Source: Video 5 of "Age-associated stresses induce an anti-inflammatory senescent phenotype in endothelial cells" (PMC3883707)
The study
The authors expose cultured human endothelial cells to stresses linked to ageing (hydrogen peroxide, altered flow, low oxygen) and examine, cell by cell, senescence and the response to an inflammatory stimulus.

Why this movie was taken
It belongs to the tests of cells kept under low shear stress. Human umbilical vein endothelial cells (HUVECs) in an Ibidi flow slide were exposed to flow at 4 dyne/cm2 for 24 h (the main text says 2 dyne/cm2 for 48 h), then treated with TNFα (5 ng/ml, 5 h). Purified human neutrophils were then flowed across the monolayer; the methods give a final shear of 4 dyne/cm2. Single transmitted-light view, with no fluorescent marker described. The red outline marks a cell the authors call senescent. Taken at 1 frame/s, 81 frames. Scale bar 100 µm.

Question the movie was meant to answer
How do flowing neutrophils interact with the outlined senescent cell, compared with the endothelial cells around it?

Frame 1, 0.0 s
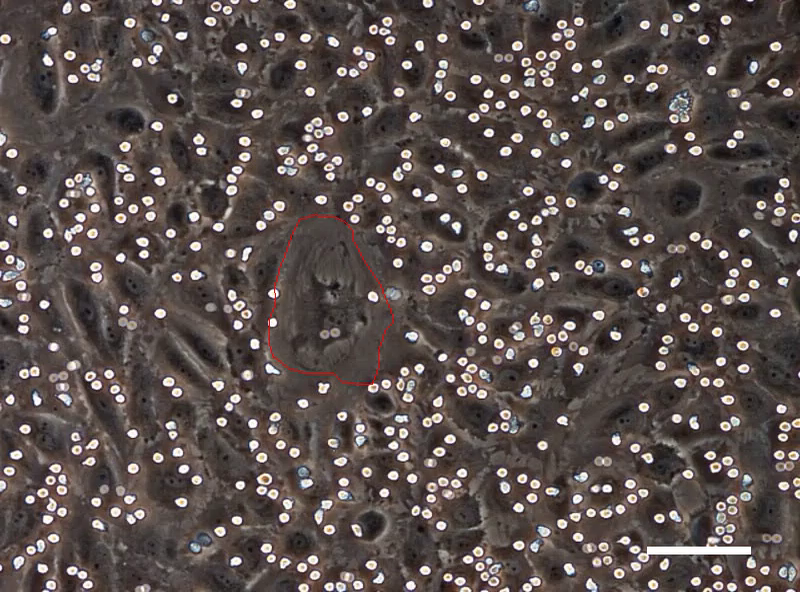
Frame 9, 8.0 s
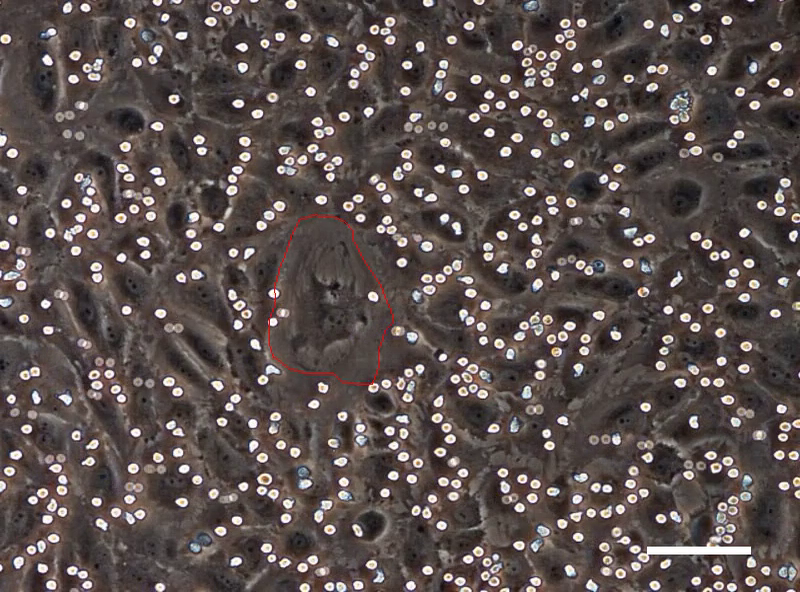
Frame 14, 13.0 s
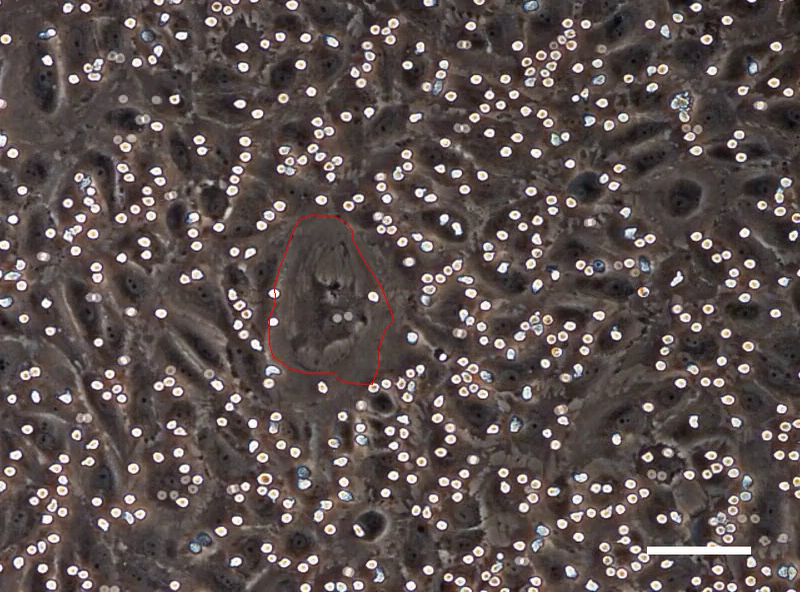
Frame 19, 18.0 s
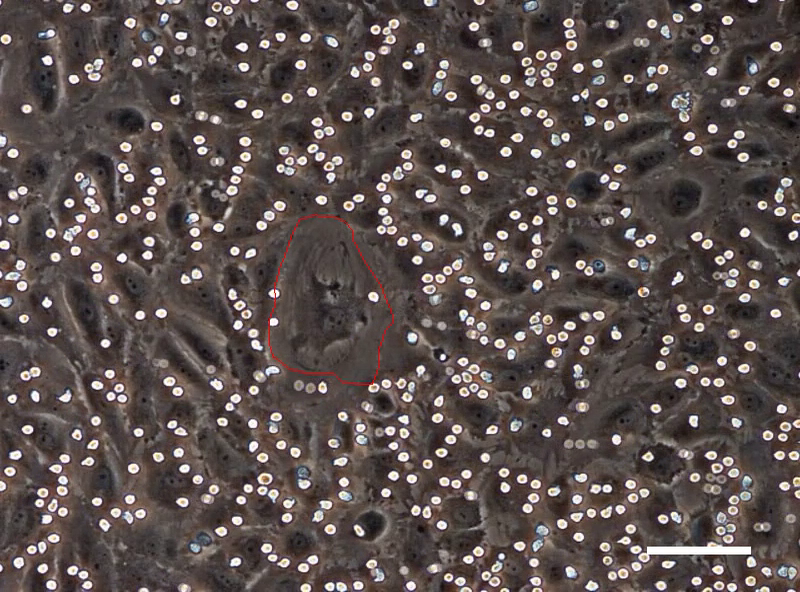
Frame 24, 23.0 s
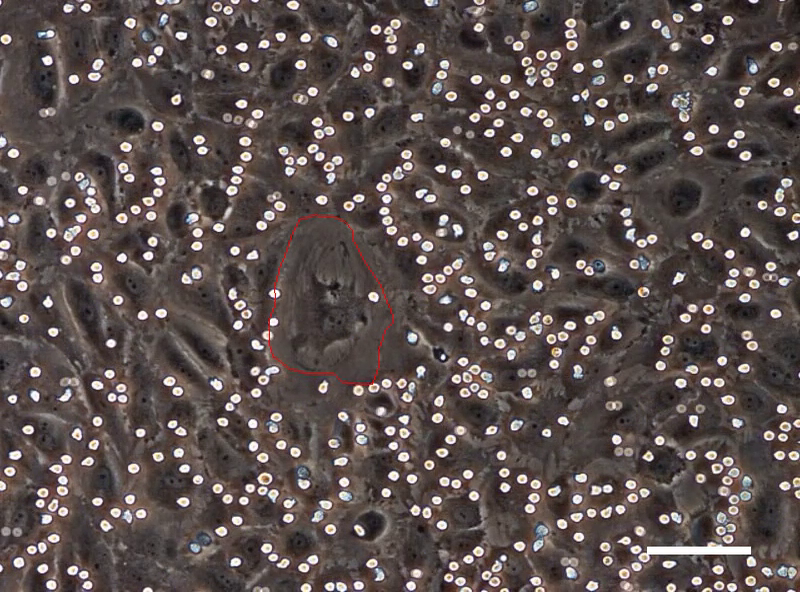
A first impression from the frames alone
Sparse loading may follow the amount of cell border per area, not only senescent surface chemistry. Frames: the three neutrophils held for all 80 s sit just inside or on the outline, and none stays over the broad interior. The two later arrivals held for over 10 s were also at the edge, and several crossers brake at or just past the margin. On neighbours, neutrophils often lie around the dark central regions rather than over them. Known: neutrophils often adhere near endothelial junctions in other preparations. Inference: one very large cell has little border per unit area, so an equal-area comparison (about 3 against about 20) could look sparse even if each micrometre of border were normally adhesive. The background does not consider this geometric explanation.

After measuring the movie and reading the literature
Cell-edge shortage alone does not explain bare cell
White blood cells rest only at the rim of this one giant aged blood-vessel cell, but one similar giant in the sister movie holds them across its middle, so a shortage of cell edge alone is unlikely to explain the bare centre, although the cause was not tested directly.

The decisive tests, staining this cell for E-selectin and labelling its borders, cannot be run on the movie, so cause is inferred throughout. What is seen concerns one cell.

The first reader's pattern is real. Three neutrophils are held inside the outline, all within about 12 µm of it, and none over the core. Neighbour density predicts about 15 and 8.5. The same outline dropped at 2,879 random positions never caught as few as three. On neighbours, neutrophils avoid nuclei: about a third of the expected number lie within 8 µm of one.

The border-length explanation survives its own stated test: two or three neutrophils are held at the rim where three to seven are expected per border length, not a significant shortage. It also needs neighbours' neutrophils to sit mainly at borders, and here it fares badly. With borders estimated midway between 142 marked nuclei, enrichment is about 12%. Away from nuclei, density is flat to about 20 µm, and load in 99 complete cells follows area (exponent 1.01, interval 0.58-1.43) rather than its square root. Estimated borders blur true ones and favour this result, so it is suggestive.

The independent evidence is Video 6, one cell. Its low-shear giant has nearly the same perimeter-to-area ratio, yet holds four neutrophils 25-40 µm inside, with a fifth crawling there. Geometry alone need not empty a centre. Neutrophils also sit over the interior of the outlined cells in Videos 3 and 4, by eye.

Movement mostly agrees with a weakly adhesive core: none of eight crossers stopped there, speed was about 10 µm/s, and all four legible ones slowed at the downstream margin. But two entrants rolled slowly 6-13 µm inside the upstream line before speeding up. The inner rim is therefore adhesive, through neighbour overlap, an inexact outline or a real border effect. 

Other results against a simple reading: neighbour density falls beyond 20 µm from borders, on 13 neutrophils, which would lower the core expectation to about four. Video 6's 'adhesive' giant carries half its area expectation and is also crossed at speed. Most held cells were present from the start and may have arrested at lower loading shear. A modest size or distance effect may add to low adhesiveness.

The paper already calls this cell anti-inflammatory and shows E-selectin-poor low-shear giants. Conclusion: pattern confirmed; border geometry not supported as the main cause, though not excluded as a contributor; what survives is the paper's own finding.

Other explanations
1) Border-length geometry alone (the first reader's reading), about 8%. For: the stated refutation test, fewer held per border length, is NOT met: within 7 px inside 2 against 3.3 expected (P = 0.35), within 10 px 2 against 4.4 (P = 0.18), within 15 px 3 against 5.8 (P = 0.17); even if all neighbour neutrophils belonged to a border, 3 against 7.0 (P = 0.08). Mild border enrichment on neighbours and an adhesive inner rim also fit. Against: enrichment is only 6-18%; in 99 complete neighbours density is unrelated to area (Spearman -0.01, P = 0.93) and N ~ area^1.01 (95% CI 0.58-1.43; border control about 0.5); Video 6's loaded interior, 1 of 1 comparable cell. Caveat: borders are Voronoi lines from 142 hand-marked nuclei; this blurs true borders and pushes the exponent towards 1, so these tests are suggestive. 
2) Low ligand plus a distance-from-border or size effect, about 30% as a contributor. For: neighbour density falls to 5.8 and 4.4 per 10^4 px2 beyond 20 and 26 px, on 13 non-nuclear neutrophils and partly from oversized Voronoi cells at the frame edge; at that density the core expectation drops to about 4.3 and P to about 0.014 (arithmetic). Video 6's 'adhesive' giant holds 7 including the crawler against 14.1 by area (P = 0.03, uncorrected). 
3) Raised nuclei deflecting neutrophils: seen on neighbours, but 8,147 of the giant's 9,156 px2 core is non-nuclear. 
4) Chance clustering: 0 of 2,879 placements. 
5) Few neutrophils reaching the cell: 8 crossed the interior in 80 s. Fast step followed by slow: 1 of 17 in the core, 110 of 645 outside; too few to decide.

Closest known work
PMC3883707 (source, opened): same cell and sparse loading, attributed to low adhesion molecules; no spatial or size analysis found. Nearest other: PMC4326911 (opened in passages): same group classes large flat senescent cells by neutrophil adhesion; no border analysis in the passages read. PMC11387759 (opened in passages): progerin-expressing endothelial cells are larger yet bind more neutrophils, so large size need not mean low adhesion; different model. PMC3608600 (opened in passages): ICAM-1 is broad over endothelial cells with extra at lateral borders, and neutrophils crawl to junctions; fits a mild border preference, no giants. PMC8437435 (opened in passages): junctional protrusions are exit hotspots; concerns exit, not arrest. PMC3527188 (opened in passages): senescent cells disturb junctions with young neighbours; no neutrophil-position result in the passages read. Left as new: only position counts on one bare and one loaded giant, too few to be a finding.

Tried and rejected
First detector missed hollow-centred neutrophils and was replaced (a check by 26). Border-length counting could not separate the models, so distance profiles, cell-area scaling, nucleus jitter and Video 6 were used. Fast-to-slow transitions are too few in the core (1/17). True borders could not be segmented in phase contrast. Could not be run: staining of this cell, labelled borders, a size-matched non-senescent cell. Searches for neutrophil position at endothelial borders or corners and for cell-size effects found no direct match.

